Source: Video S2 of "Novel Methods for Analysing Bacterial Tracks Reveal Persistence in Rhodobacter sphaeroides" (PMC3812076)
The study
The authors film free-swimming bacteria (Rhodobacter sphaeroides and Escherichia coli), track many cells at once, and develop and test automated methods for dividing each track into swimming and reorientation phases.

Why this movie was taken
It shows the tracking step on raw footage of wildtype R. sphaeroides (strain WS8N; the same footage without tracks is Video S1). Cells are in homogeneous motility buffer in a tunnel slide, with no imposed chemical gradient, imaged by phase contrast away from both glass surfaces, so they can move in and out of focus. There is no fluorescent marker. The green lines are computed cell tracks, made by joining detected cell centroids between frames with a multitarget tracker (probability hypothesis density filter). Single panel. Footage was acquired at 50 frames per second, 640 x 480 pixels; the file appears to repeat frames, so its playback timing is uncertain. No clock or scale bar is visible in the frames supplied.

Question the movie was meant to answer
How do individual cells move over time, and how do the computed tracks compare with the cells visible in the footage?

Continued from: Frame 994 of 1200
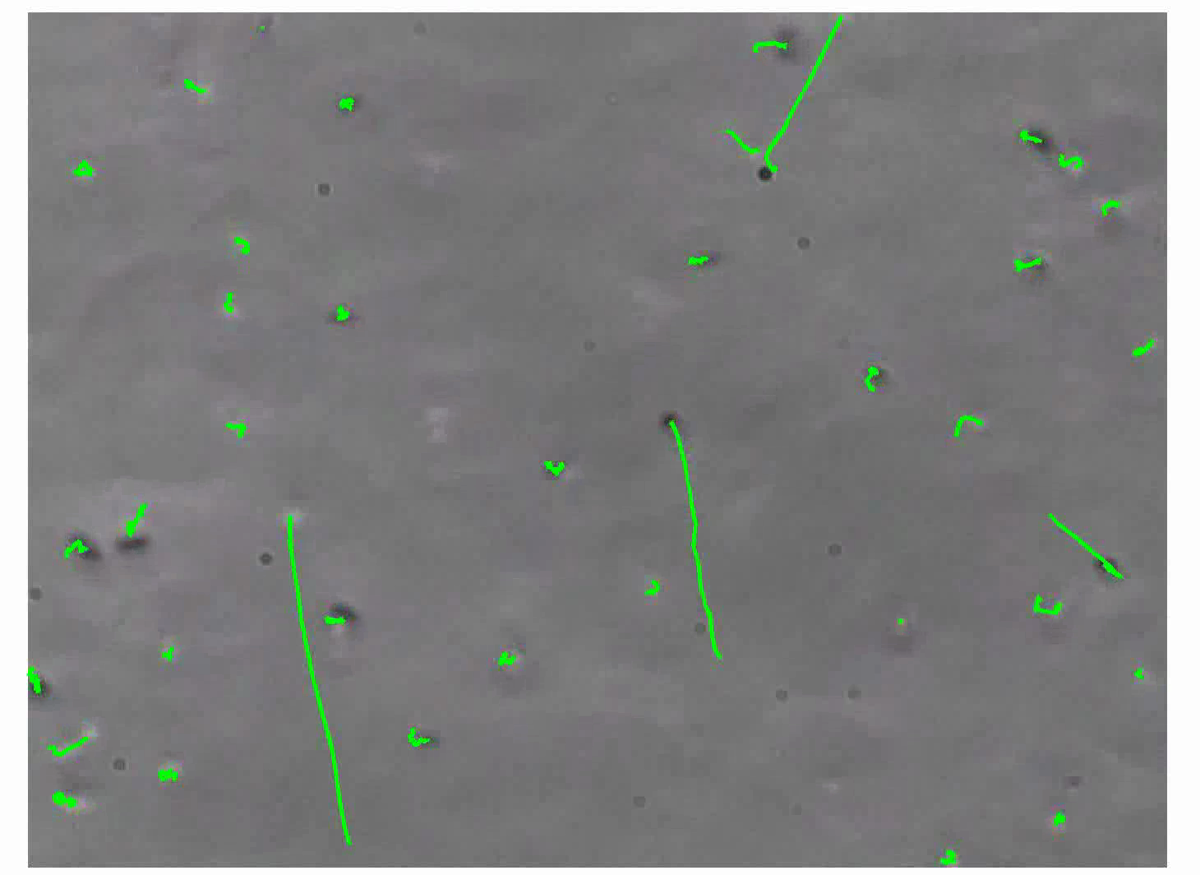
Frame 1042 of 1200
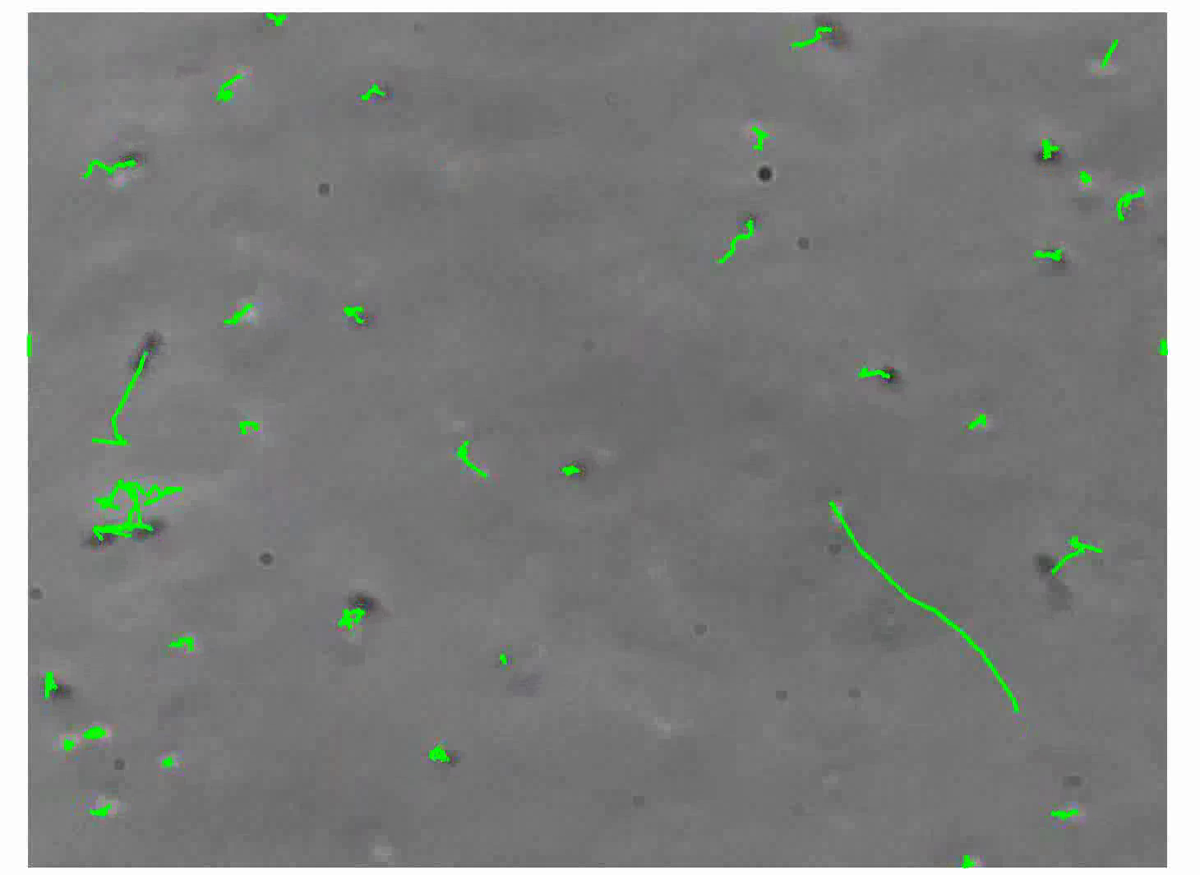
One left-hand cell shows a clean run, stop and turn. The dark swimmer entered at the left edge, ran rightward and stalled for nearly half the interval, then sped off toward upper right, about 60° from its first heading. Its track spans the whole sequence and no close neighbour confuses it, so a motor stop is the likely cause; whether Brownian rotation or the restarting filament turned the body cannot be seen.

Near the upper-left corner, a dark cell swam out at the left edge, and a dark cell came back from there toward lower right and halted beside a bright jitterer. One track links the two across the edge, so they may or may not be the same cell. The bright lower-left cell kept its thrust, swimming to the upper edge on a gently bending path. At right, a runner swept up and left past a jitterer, bent there and slowed. The jitterer vanished as it passed, so the later half may belong to that neighbour restarting.

Just below the left-hand stop, two dark cells drew together and the tracker tangled them with a bright patch above; those zigzags are probably tracking errors. The mid-field track that headed upward curved left and was lost. Jitterers still drift rightward.

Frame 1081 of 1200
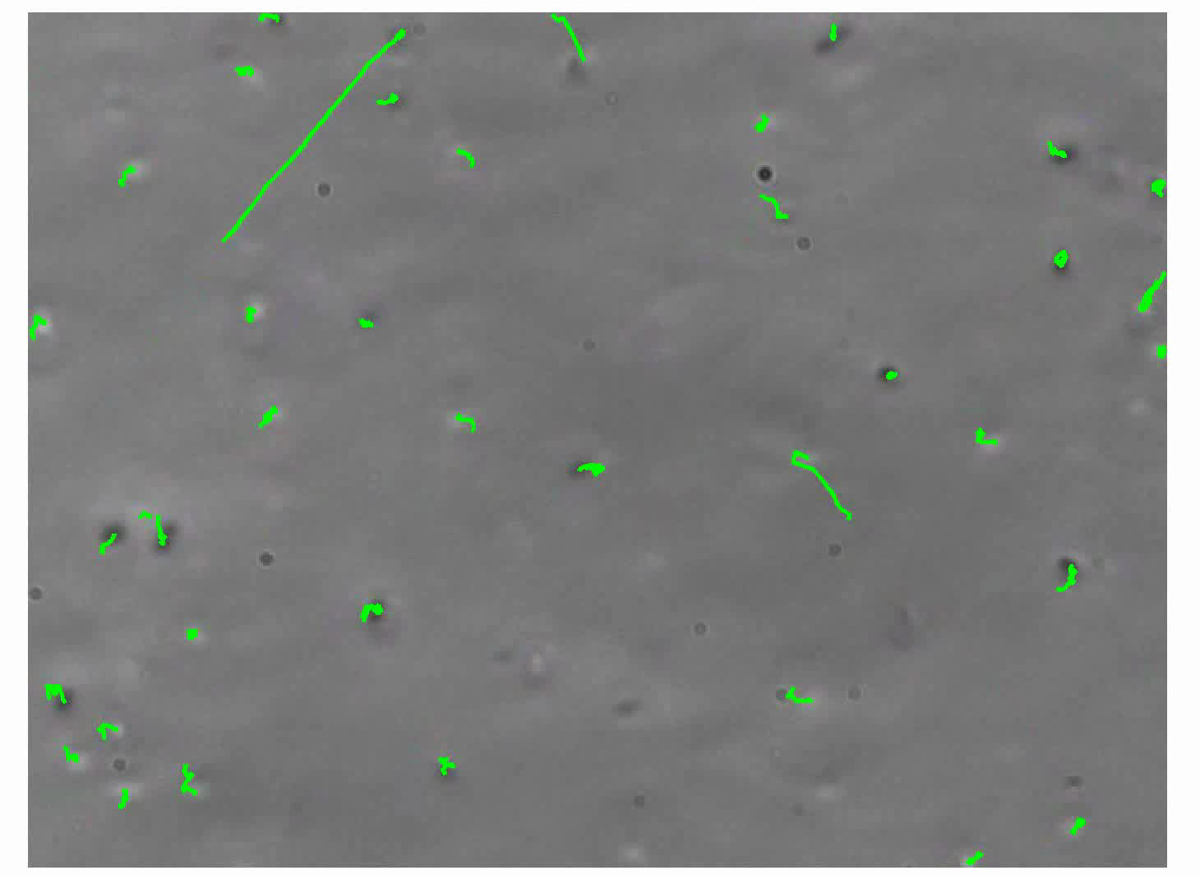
Sustained thrust carries the restarted left-hand swimmer almost straight to near the upper edge. Its track tip then stays put with no clear cell there, so it may have stopped or left focus. The long, smooth run fits a motor turning steadily once re-engaged.

At upper left, the dark cell that had halted beside a bright jitterer restarted after about ten frames and swam upward, turned by about 125°, at about half the main runner's speed before being lost. So short a stop with so large a turn fits the suggestion that restarting itself swings the body [PMC9198570]. The mid-right cell stalled for about half the interval, crept on along nearly its earlier heading, then hooked and lingered. Intermittent or weak propulsion is likely, and this pause turned the body little.

Another runner swept down and left from the upper right past dark jitterers without a visible pause. Two further runs, toward lower left and left, seem to start at jitterers that stayed behind and gained new tracks, so those links are probably false. The tangled dark pair is tracked separately again, supporting tracking error. Jitterers still drift mostly rightward.

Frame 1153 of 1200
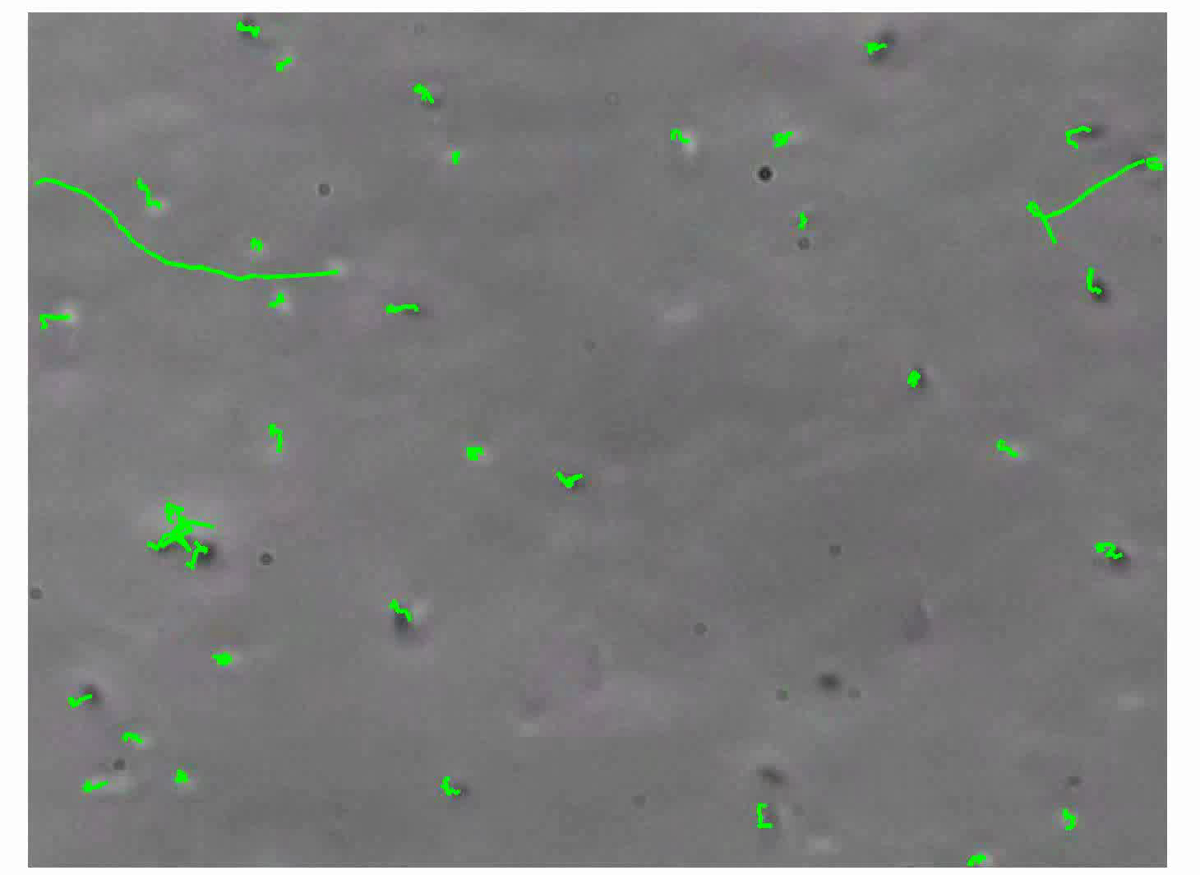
Two cells restart after stops. The bright cell near the two lower-right debris spots had barely moved, then swam toward lower left at roughly half a runner's speed, stopped and jitters again. No cell stayed at its starting point, so this supports a paused swimmer whose motor re-engaged briefly. Just above, a dark cell ran in, stopped for about 25 frames, then sped off toward lower right, roughly 95° from its first heading. The tracker held it only while it was stopped and missed both runs.

Another bright cell ran up and left from the right edge, lingered for about 15 frames in a small knot, then continued on a similar heading, so a stop of that length need not turn the body much. It may be the bright cell now halted to the left of its last position, but the track broke there.

Two runs show no visible pause: one down from the upper edge until lost, and one entering at left, which bends smoothly in an S, probably through rotational diffusion.

The curved upper-right track may join different cells. The mid-right cell stayed stalled before being lost. The left-hand dark pair is tangled again with the bright patch.

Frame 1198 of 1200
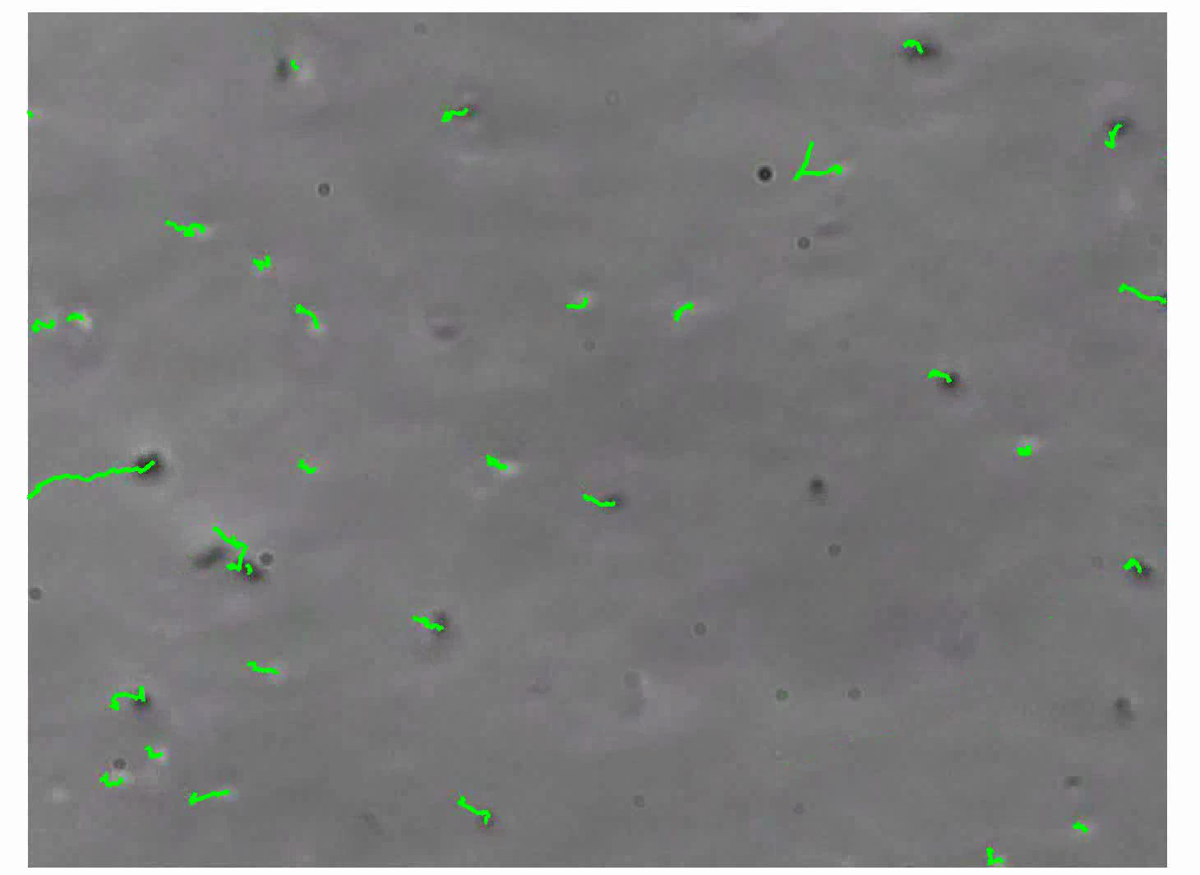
Stopping and restarting thrust still shapes the paths to the movie's end. The bright swimmer on the smooth S-shaped run hooked upward, lingered for under ten frames, then ran back to the left at full speed before its track was lost. The cell itself is visible at the head throughout, so this is a real near-reversal, and a very brief stop was enough for it.

The untracked dark cell ran on toward lower right and halted, gaining a track only then. A second dark cell, starting beside a lower-right jitterer, ran toward the right edge at steady speed as its path curved upward. It passed the halted cell and crossed a jitterer near the edge without a visible pause, so thrust was sustained.

Another runner swept down and left from the upper edge until its track broke. A bright cell then lingered just beyond that point, probably the same swimmer after stopping. Its passage coincided with a kink in a jitterer's track, which may be a linking error.

A dark cell entering at left advances more slowly along a wiggly path, suggesting weak propulsion. The dark pair briefly separated, then tangled again. Jitterers still drift rightward past fixed debris.

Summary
From other work, each *R. sphaeroides* cell swims by turning one flagellar motor in a single direction. It reorients by stopping: CheY6-P locks the motor, the filament coils, and the body turns before or as thrust returns, apparently by more than Brownian rotation alone [PMC9198570]. Motor state was not imaged, so stops here are inferred from paths. Times are frame numbers because playback timing is uncertain.

Throughout, most tracked cells jittered and drifted past fixed debris, while a few ran through the focal layer. A cell stalled by frame 67 and resumed on nearly the same heading by 130. Larger turns followed: about 150° by 235, a probable near-reversal by 373, about 145° by 445 and roughly a right angle by 481. Runs were fewest around 235–373 and more frequent from about 481, with no single peak. Near 994, one cell turned about 100° in a hook and later only about 20° after a longer pause. By 1042 a left-hand swimmer had run, paused and left about 60° from its first heading, then swum nearly straight by 1081. Near the end, the S-shaped runner reversed. Drift reversed early (283–445) and was mostly rightward from 520.

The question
The movie answers partly. Individual cells alternate between runs, which are straight or gently curved, and pauses followed by small to large turns; the left-hand swimmer (1042–1081) is the clearest case. Tracks follow well-separated, in-focus cells closely, as in the long lower-left run at 994. They fail at close approaches and when cells change depth: the central pair (130), the slow swimmer's contacts (373–445) and the left-hand dark pair (1042–1198) gave swaps, false links or split histories. The tracker also missed whole runs of plainly visible fast cells (left by 235, mid-field by 622, lower right at 1153), in two cases holding the cell mainly while it was stopped. Tails drop old positions, and the movie shows neither ground-truth identities nor swimming and reorientation labels, so accuracy and stop rates cannot be measured by eye.

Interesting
1. Some jitterers are paused swimmers. One near the lower-right debris swam briefly and stopped again (1081–1153), and a mid-field swimmer stopped, ran and stopped (520–622). I am fairly sure of these, but not of what fraction they represent. Unstimulated motors reportedly turn about 85% of the time [PMC9198570], so the long-lasting jitterers are probably mostly non-motile. Long tracking of single cells, with fluorescently labelled flagella, would separate the two.

2. Stop length did not obviously set the turn. Pauses of about 10 frames preceded turns of roughly 150° (235), 125° (1081) and near-reversal (1198), while longer ones preceded turns of about 20° (130, 1153). Rotational diffusion alone would make longer stops turn cells more on average, so an active swing at restart is plausible. The cases are few, hand-picked and seen in projection, so confidence is moderate. Turn angle against stop duration for many cells, in buffers of different viscosity, would test this.

3. Some cells creep along wiggly paths: one at right (235–520, later roughly doubling its speed and leaving) and another at left (1198). Weak proton-motive force, few engaged stators or a damaged filament could explain this, as could movement in depth or frequent brief stops; the speed change argues against a fixed defect. I have low confidence in any single cause. Three-dimensional tracking with labelled flagella, or tethered-cell motor-speed measurements while proton-motive force is altered, could distinguish them.

